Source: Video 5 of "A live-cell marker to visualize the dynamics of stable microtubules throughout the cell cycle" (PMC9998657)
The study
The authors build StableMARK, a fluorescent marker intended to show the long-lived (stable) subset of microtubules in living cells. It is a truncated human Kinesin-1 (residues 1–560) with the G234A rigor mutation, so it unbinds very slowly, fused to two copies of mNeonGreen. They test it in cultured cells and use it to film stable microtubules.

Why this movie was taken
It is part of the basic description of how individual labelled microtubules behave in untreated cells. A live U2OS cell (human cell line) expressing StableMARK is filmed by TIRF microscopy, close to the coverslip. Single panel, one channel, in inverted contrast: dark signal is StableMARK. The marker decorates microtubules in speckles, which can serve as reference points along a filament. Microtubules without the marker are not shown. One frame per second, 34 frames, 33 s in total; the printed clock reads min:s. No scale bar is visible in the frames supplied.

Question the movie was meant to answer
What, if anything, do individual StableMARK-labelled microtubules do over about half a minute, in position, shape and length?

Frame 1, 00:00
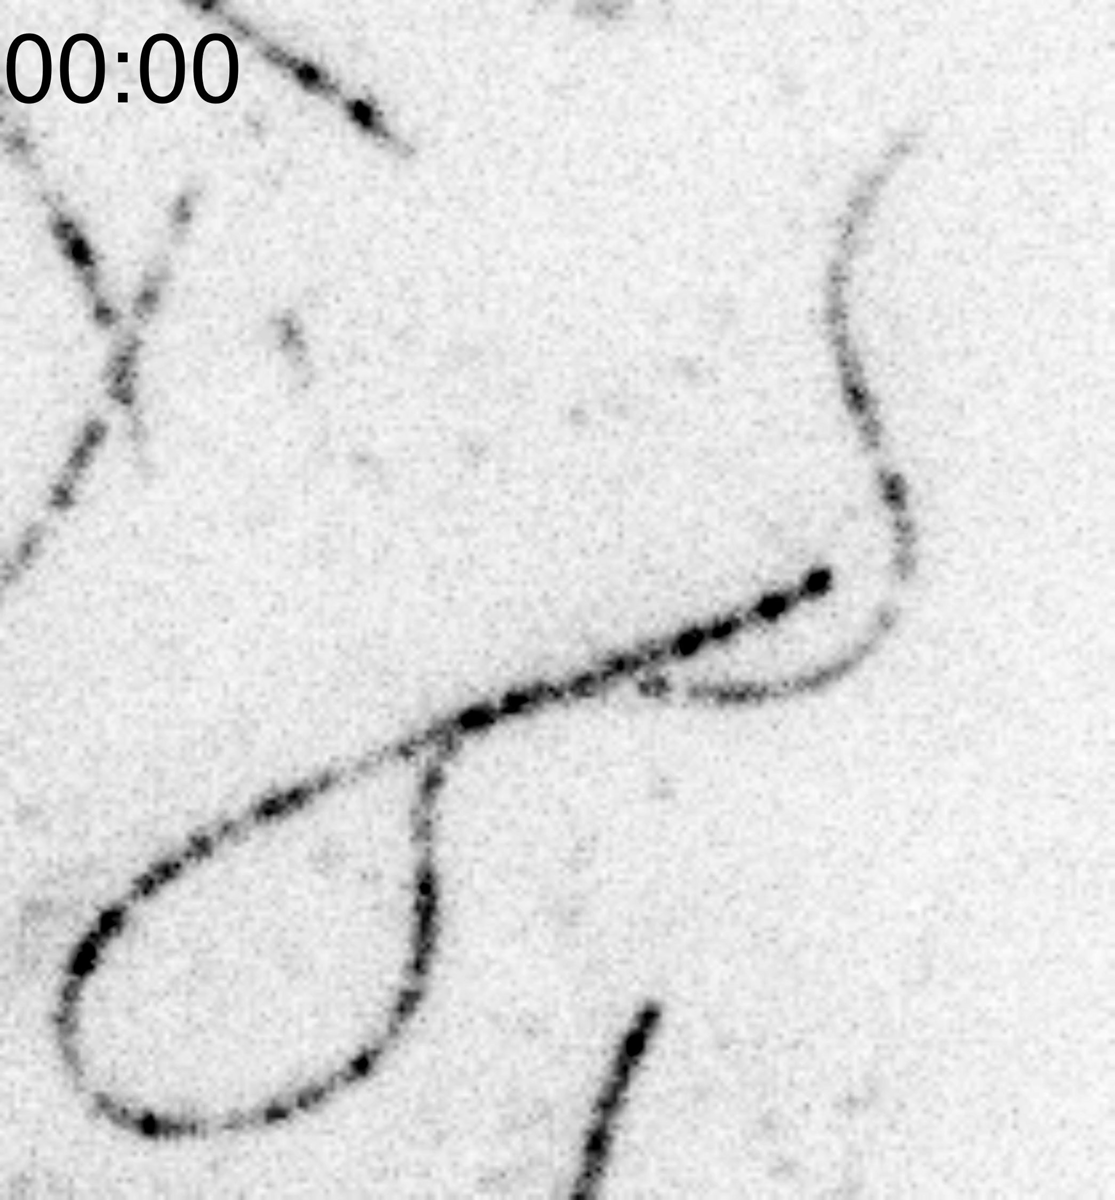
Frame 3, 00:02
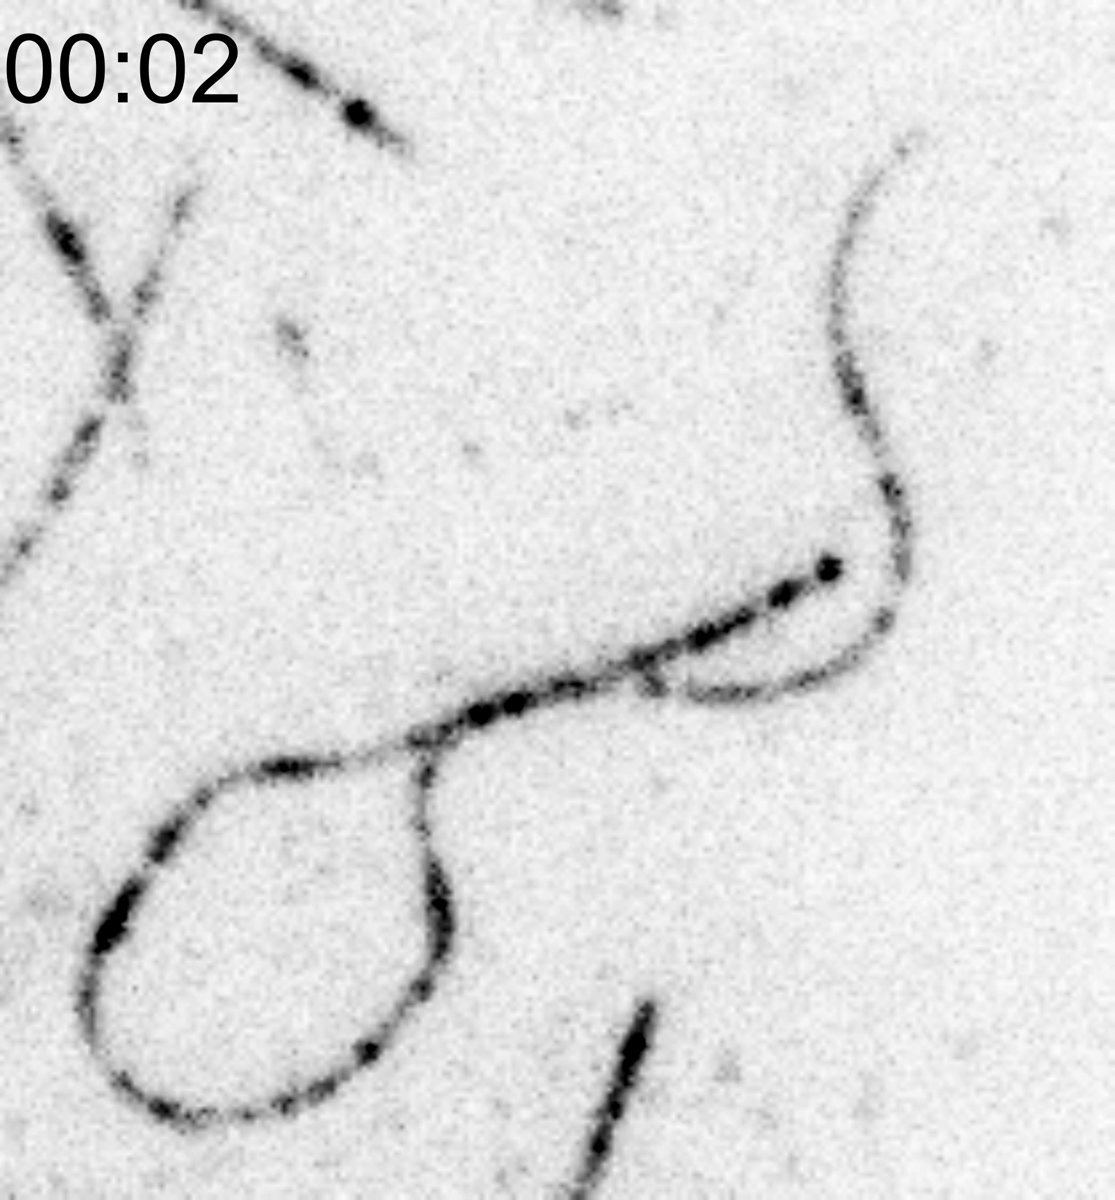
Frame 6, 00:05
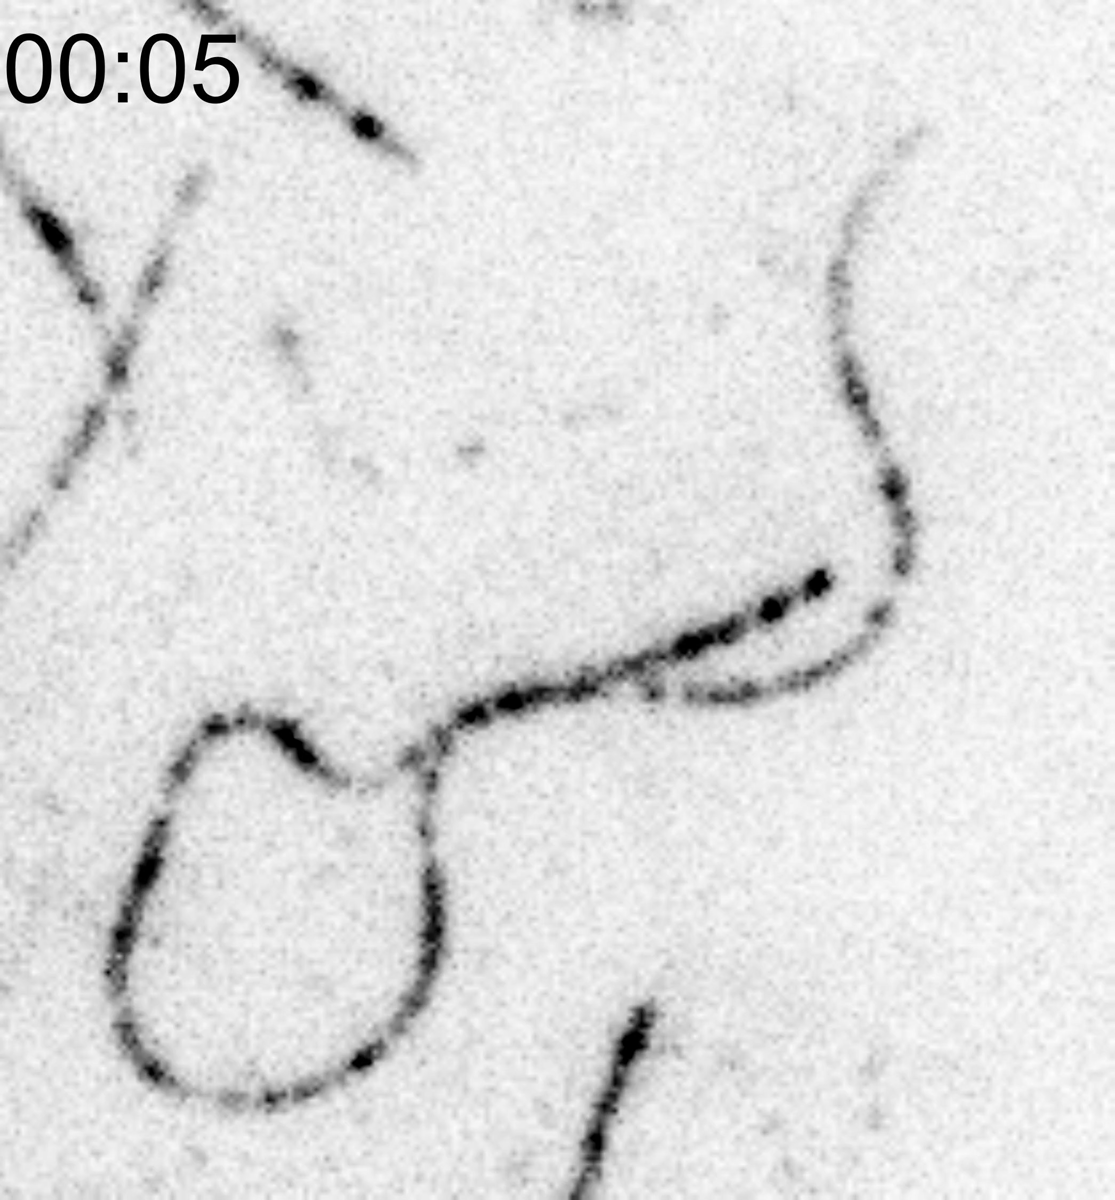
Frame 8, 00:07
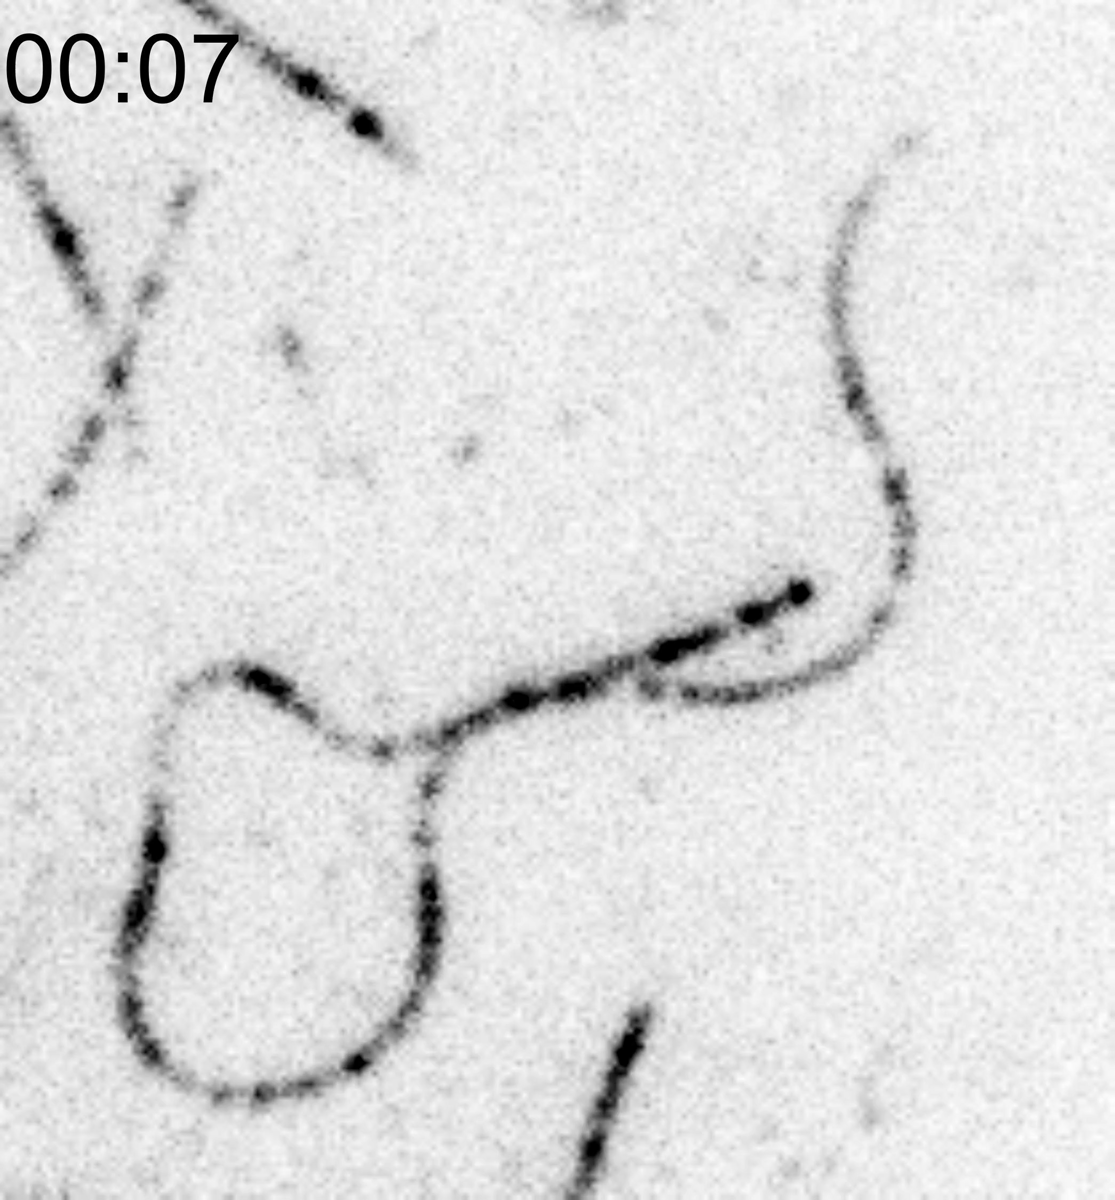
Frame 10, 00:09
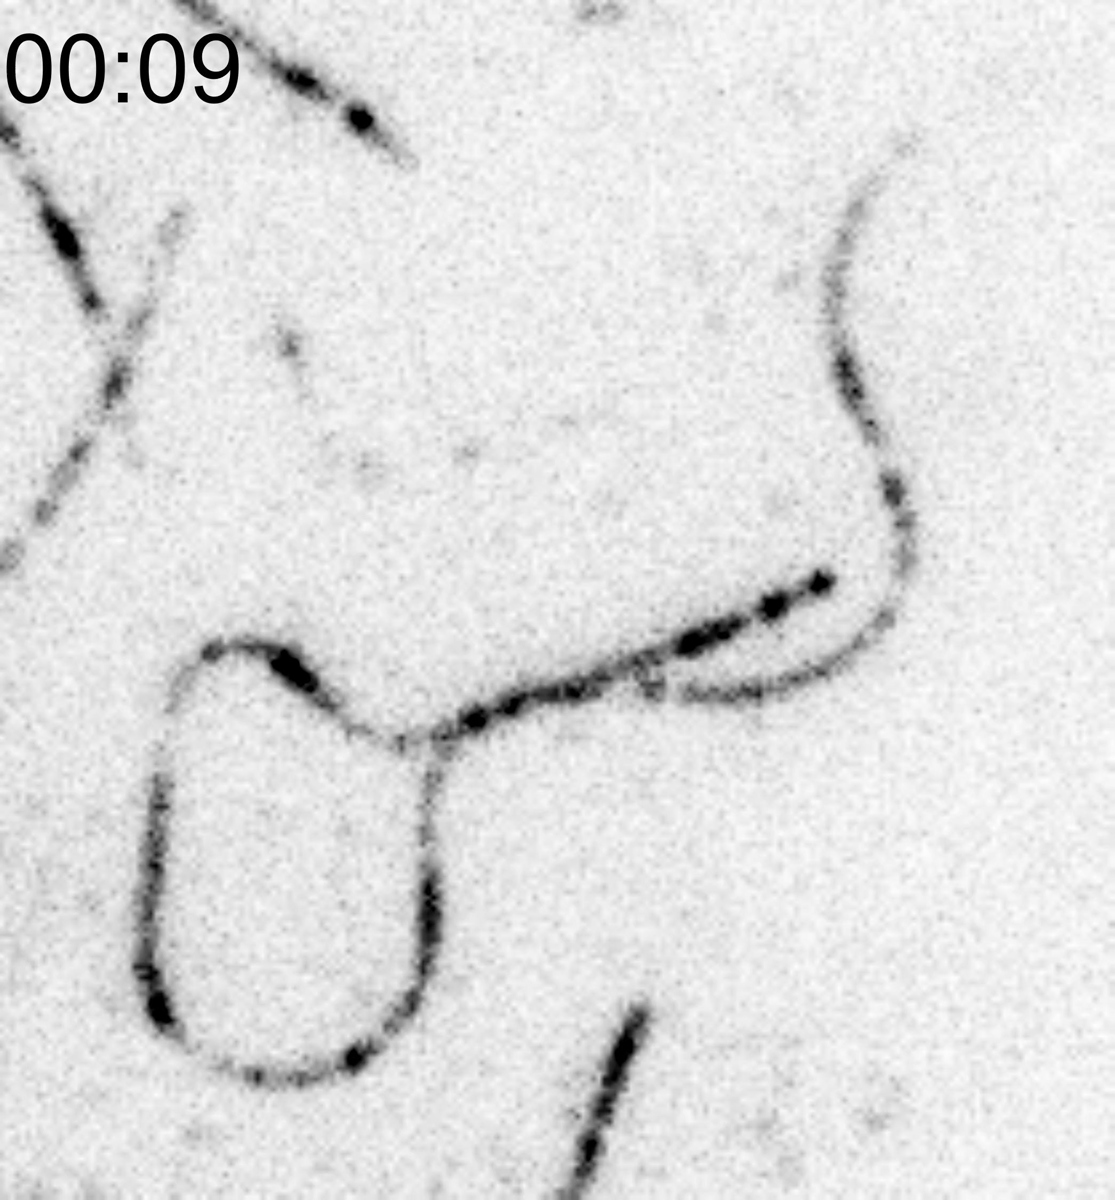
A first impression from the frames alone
A microtubule repeatedly reels its own loop in and out, perhaps by sliding against itself. Seen: the tip and outer-arm patches advance, retreat, advance for several seconds, stall and recoil, with speckle spacing kept, while the returning arm beside them stays nearly still. The S-shaped strand may continue the returning arm. Inference: if so, a folded filament necessarily overlaps itself with opposite polarity, and bridging motors could pay lattice in and out. From other work, motors can slide antiparallel microtubules. A self-sliding loop in an interphase-like cell would be unusual, but continuity and motors are both unproven.

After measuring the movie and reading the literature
A looped microtubule feeds its own loop
One long-lived microtubule folded back across itself in one living cell passes up to 1.8 micrometres of its length out of its loop and takes about half back, with little change in total length; what drives it was not tested, and outside motors are more likely than sliding along itself.

What drives this movement cannot be settled here: the movie has no tubulin channel, polarity mark, inhibitor or cut, and it is one filament in one cell.

What is seen is clear. A long-lived microtubule is folded so that one free arm lies along its returning arm, leaving a teardrop loop. Traced from a fixed height on the returning arm round the loop to the tip, the contour is 19.31 um, SD 0.14 um. The later frames read about 0.25 um short, probably a tracing or tilt error at the buckle, which I did not test. So loop and tip arm are one filament, and the authors draw it so; the join to the S-shaped strand is less certain. What changes is the lattice held in the loop: it gives up 1.82 um between frames 8 and 29 and regains 0.95 um by frame 34, while the tip moves oppositely (r = -0.98, frames 1-14). The first small excursions are near the tracing error.

The movement has three acts. In frames 1-8 the outer limb is thrown into a dent and loop curvature more than doubles, while the tip shifts less than 0.3 um. In frames 10-13 the dent flattens and the tip advances about 0.75 um. From frame 14 the tip lies against the S-strand; the loop still yields lattice, more slowly, and the arm buckles up to 0.8 um from its partner. At frame 30 the buckle collapses and lattice returns to the loop.

These steps make outside motors, bending and pushing a filament held near its neck, the likeliest cause (inference, about 60%). Bending appears on the loop first, the fastest advance accompanies its release, and the proximal overlap opens too wide to bridge while lattice still leaves the loop. Two facts go the other way: the still returning arm is what self-sliding predicts, and the neck crossing, where a push could arise, stays in contact throughout. Self-sliding therefore stays at about 12-15%, and sliding on an unmarked microtubule at about 15%; V2 shows many. Passive motion alone is unlikely because bending rises twice.

The same hairpin exchange appears in 0 of 3 other movies. By eye, one V4 filament slides without a self-overlap and one V1 filament coils over itself.

The paper shows this movie in Fig. 3E as looping and "active curvature induction"; a reviewer doubted "active looping". Transport toward a pinning point, buckling and relaxation are known from LLC-PK1 cells. New here is only the hairpin geometry with a blocked tip and recoil: a new case of a known kind.

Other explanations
1. Antiparallel self-sliding by bridging motors, about 15%. For: opposite polarity in the overlap follows from the fold; arms are unresolved from each other before frame 17; axial motion with a still returning arm; the neck crossing stays in contact throughout. Against: most bending first appears on the loop; the largest advance follows dent release; the proximal overlap opens by up to 0.8 um while the loop keeps giving up lattice (slowly, 0.02 um/s). Not excluded at the crossings or distal part.

2. Sliding on an unmarked microtubule along the overlap, about 15%. For: V2 has many tubulin-positive, marker-negative microtubules. Against: nothing direct; cannot be tested here.

3. Purely passive relaxation or thermal motion, about 5%. For: frames 11-13 and 29-34 look like relaxation. Against: squared curvature doubles or nearly doubles twice (frames 1-7, 17-29).

4. Two filaments: loop and S-strand not joined, about 5%; this would not alter the loop exchange. For: a dim gap near the crossing. Against: the second strand of the eye runs towards the S-strand, and the authors draw a single line.

5. Drift, bleaching or editing artefact, <1%.

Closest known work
Nearest: PMC4790857 (passages opened), Transient Pinning and Pulling: in LLC-PK1 cells, marked segments move along the contour to a transient pinning point, bend, and relax on release; dynein inhibition reduces this. Same: marks on the lattice, tangential transport, buckle, relaxation. Differs: no self-crossing hairpin described in those passages; direction known; motor tested. Left as new: only the hairpin geometry with a blocked tip and recoil.

PMC5364406 (passages opened): kinesin-1-preferred, acetylated microtubules in COS-7 cells are curved and continuously bent by microtubule-specific force generators. No loop exchange.

PMC12582565 (passages opened): KIF5B slides microtubules in beta cells, seen with rigor-kinesin marks; kinesore exaggerates looping. It cites Straube 2006 and Randall 2017 (neither opened). Sliding is on other microtubules.

PMC11483626 (passages opened): clamped microtubules on dynein surfaces cross themselves in vitro, driven from outside.

PMC3762337 (abstract opening only): dynein slides separate antiparallel microtubules in vitro; makes rival 1 possible.

Ten searches, titles and abstracts only, gave no cellular microtubule sliding antiparallel to itself.

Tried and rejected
Patch cross-correlation of the returning arm gave unstable along-filament shifts; contour tracing replaced it. Automatic traces short-cut the neck in frames 6 and 9 and took the wrong eye strand in most of frames 18-31, which made the contour look up to about 60 px shorter; forced routing restored most but not all of this. Growth or shortening rejected on contour and speckles. The V1 tubulin channel was too dim to show a track beside its coiling filament. Not run: variation of the curvature smoothing; a filament-by-filament count in V1, V2 and V4; a search for a track in V2.

